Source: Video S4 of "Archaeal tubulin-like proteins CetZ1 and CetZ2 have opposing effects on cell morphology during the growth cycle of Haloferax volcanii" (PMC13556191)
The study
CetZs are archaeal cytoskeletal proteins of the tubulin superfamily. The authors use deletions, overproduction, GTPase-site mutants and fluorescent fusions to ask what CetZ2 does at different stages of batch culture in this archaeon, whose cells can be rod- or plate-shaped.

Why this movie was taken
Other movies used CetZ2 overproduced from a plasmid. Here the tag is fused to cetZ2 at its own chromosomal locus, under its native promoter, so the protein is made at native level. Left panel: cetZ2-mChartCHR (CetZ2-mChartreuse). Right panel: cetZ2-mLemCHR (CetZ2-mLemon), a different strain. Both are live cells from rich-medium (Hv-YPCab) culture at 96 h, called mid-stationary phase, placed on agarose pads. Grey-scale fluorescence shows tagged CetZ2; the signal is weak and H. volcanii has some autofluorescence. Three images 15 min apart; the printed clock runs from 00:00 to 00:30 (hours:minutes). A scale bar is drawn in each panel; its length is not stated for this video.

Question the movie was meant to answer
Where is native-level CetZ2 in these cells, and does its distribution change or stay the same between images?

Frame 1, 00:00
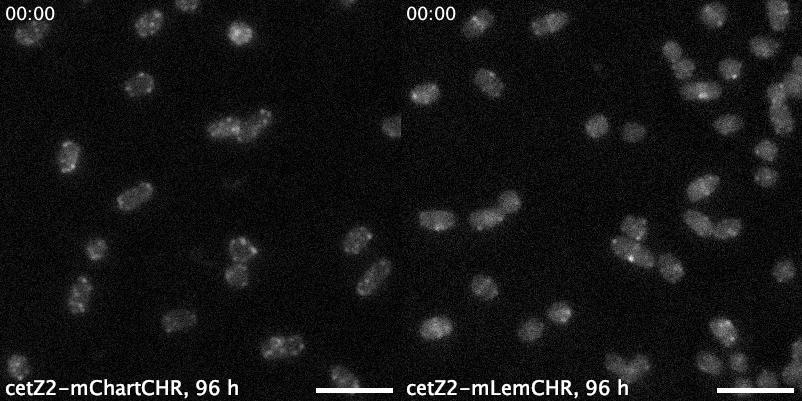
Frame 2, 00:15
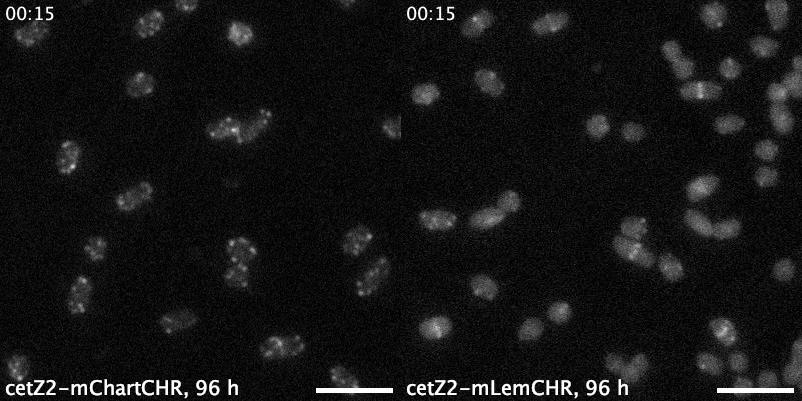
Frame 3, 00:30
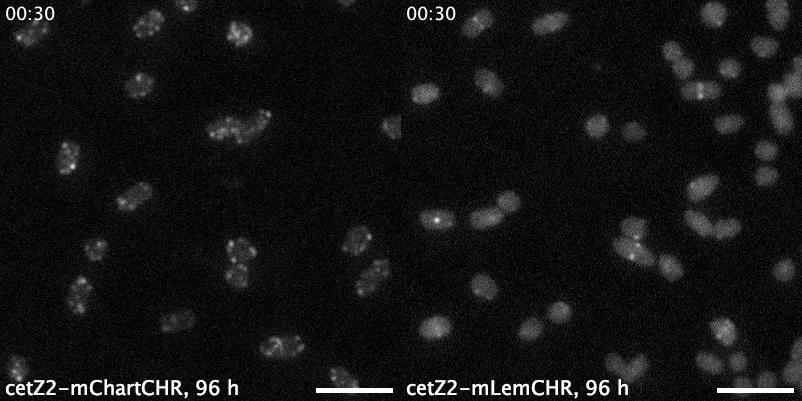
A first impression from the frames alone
Native-level CetZ2 goes from a one-sided midlength patch to a full-width midcell band within 15 min, and the band then changes without visible constriction. Seen: both rods start with a bright patch at one side near midlength. At 00:15 signal crosses the whole width, fairly even in one rod and beaded in the other. At 00:30 one band persists unevenly and the other is reduced to two spots at opposite edges. Neither rod clearly pinches in. Known: FtsZ1 and FtsZ2 drive division in this species, and CetZ proteins are regarded as shape proteins, so a transverse CetZ2 structure at native level in stationary phase is unexpected. Inference: CetZ2 may read a midcell cue or join an idle division site. A partial ring viewed side-on could also give patch, band and two spots as it turns over.

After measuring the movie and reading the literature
CetZ2-mLemon foci favour midcell in stationary cells
In one field of resting archaeal cells, the cytoskeletal protein CetZ2 made at natural level and tagged with mLemon gathered near the middle of 9 of 21 cells and sometimes spanned the cell as a stripe, whereas the same protein with a sister tag did so in 0 of 10.

CetZ2 helps Haloferax volcanii keep its plate shape in stationary phase. The first reader picked two mLemon-tagged rods and saw a side patch become a full-width midcell band within 15 minutes.

One of the two shows that sequence. In the mid-height rod the signal is strongly one-sided at 00:00, crosses the width as beads at 00:15 and leaves two edge spots at 00:30. In the upper-right rod a full-width band is already present at 00:00 and only its evenness changes. No pinching is visible. Drift is negligible.

Across the field, 8 of 21 mLemon cells score as banded at midcell in some frame and 3 of 21 in all three; none do off-centre. Cell thickness inflates this score, and with a local reference most cell-frames have no band, though the high scores still cluster at the centre. Focus position is the sounder measure: 67 of 140 mLemon foci (48%) lie in the central fifth, where area predicts 25%, and 44% without the two rods; only 16 of 134 mChartreuse foci (12%) do. Nine of 21 mLemon cells and 0 of 10 mChartreuse cells have at least half their foci there. By band count alone the strains do not differ significantly (8 of 21 vs 1 of 10).

Evidence against a general rule is substantial. The sister tag avoids midcell, and overproduced CetZ2 in stationary cells is as often transverse off-centre. I opened four other movies and found no clean repeat; none has native-level CetZ2. There is no tag-only strain, division marker or z-stack.

The paper prints this field in Fig. S5B, bands included, but its text mentions only movement, treats the two fusions as similar and quantifies mChartreuse. Mid-cell CetZ2 is described in overproducing log-phase cells, and CetZ1 is enriched at midcell in early log, so the place is not unprecedented. CetZ2's reported mobility makes remodelling within 15 minutes expected. What remains new is the native-level, stationary-phase bias in this field and its dependence on which fusion is viewed.

My reading is a patchy, remodelling CetZ2 assembly near midcell, at about even odds of being native biology; a tag or strain effect is the chief rival. SepF marks midcell in all cells of another study, so a landmark is plausible, but recruitment by FtsZ or SepF is untested. Absence of pinching in 30 minutes on a salt-water agarose pad says little.

Deciding experiment: both fusions in replicate, with z-stacks and a SepF or FtsZ1 marker, beside untagged and tag-only strains.

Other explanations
1. Tag- or strain-specific localisation, about 0.35. For: mLemon and mChartreuse differ strongly in focus position. Against: mLemon was derived from mChartreuse by five substitutions and developed as monomeric, tested in E. coli; both fusions have wild-type-like circularity and a fusion-size band. Not excluded; the imaging channel and focus may differ between panels too.
2. Unchanged partial ring with tilt or focus varying. Possible for A. For B less likely: edge sharpness of the field is similar at 00:00 and 00:15 (98th percentile 14.1, 13.9) and slightly lower at 00:30 (12.8), while B's outer near edge falls 104 to 22 and 26 and its far edge rises 21 to 48 and 52. A small rotation of the cell or ring is not excluded.
3. Chance alignment of edge foci. 67 midcell foci observed against at most 56 in 2,000 area-matched simulations. Simulations treat repeated frames as independent; the cell bootstrap (36-58%) also excludes 25%.
4. Thickness or autofluorescence dome. Accounts for much of the central band score, including the paired test and strain test in a check, so those p values are not used; does not explain narrow beads.
5. Bleaching. Can lose foci, cannot make B's new band.
6. CetZ2 at an idle FtsZ site. Compatible and untested.

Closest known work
Nearest: PMC13556191 (opened; source). Same: mid-cell CetZ2 in mid-log when overproduced, moving CetZ2 in stationary phase, and Fig. S5B shows these bands uncommented. Left as new: the count of midcell bias at native level in stationary phase (mLemon, one field) and the difference from mChartreuse.
PMC11621097 (opened): CetZ1-mTq2 enriched at midcell and poles in early log; different protein and stage.
PMC8187382 (opened): SepF at midcell in all imaged cells; a candidate landmark; says CetZs are not in division.
PMC9856176 (opened, passages): CetZ family; no CetZ2 midcell localisation in those passages.
PMC12002091 (opened, passages): source of both tags.
PMC4369195: attempted, not available. Ref. 21 of the source (overproduced CetZ2 in motile rods): searched for, not found; known only as cited there.

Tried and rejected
Drift as a cause, and bleaching as the cause of B's new band: rejected. First band score and the p values in a check are biased by cell thickness; replaced by the local reference and focus positions. Strain difference by band count: not significant (8 of 21 vs 1 of 10). The one mChartreuse cell above 1.2, at (282,347), is a curved patch near its midline. CetZ2.E212A without CetZ1 (S5) scored 6 of 7 mid and 4 of 7 off, static and often oblique: not taken as a repeat. Movie S7 shows bright CetZ1 bars in stationary cells, viewed only. Reader's one-sided start in rod A: not upheld.

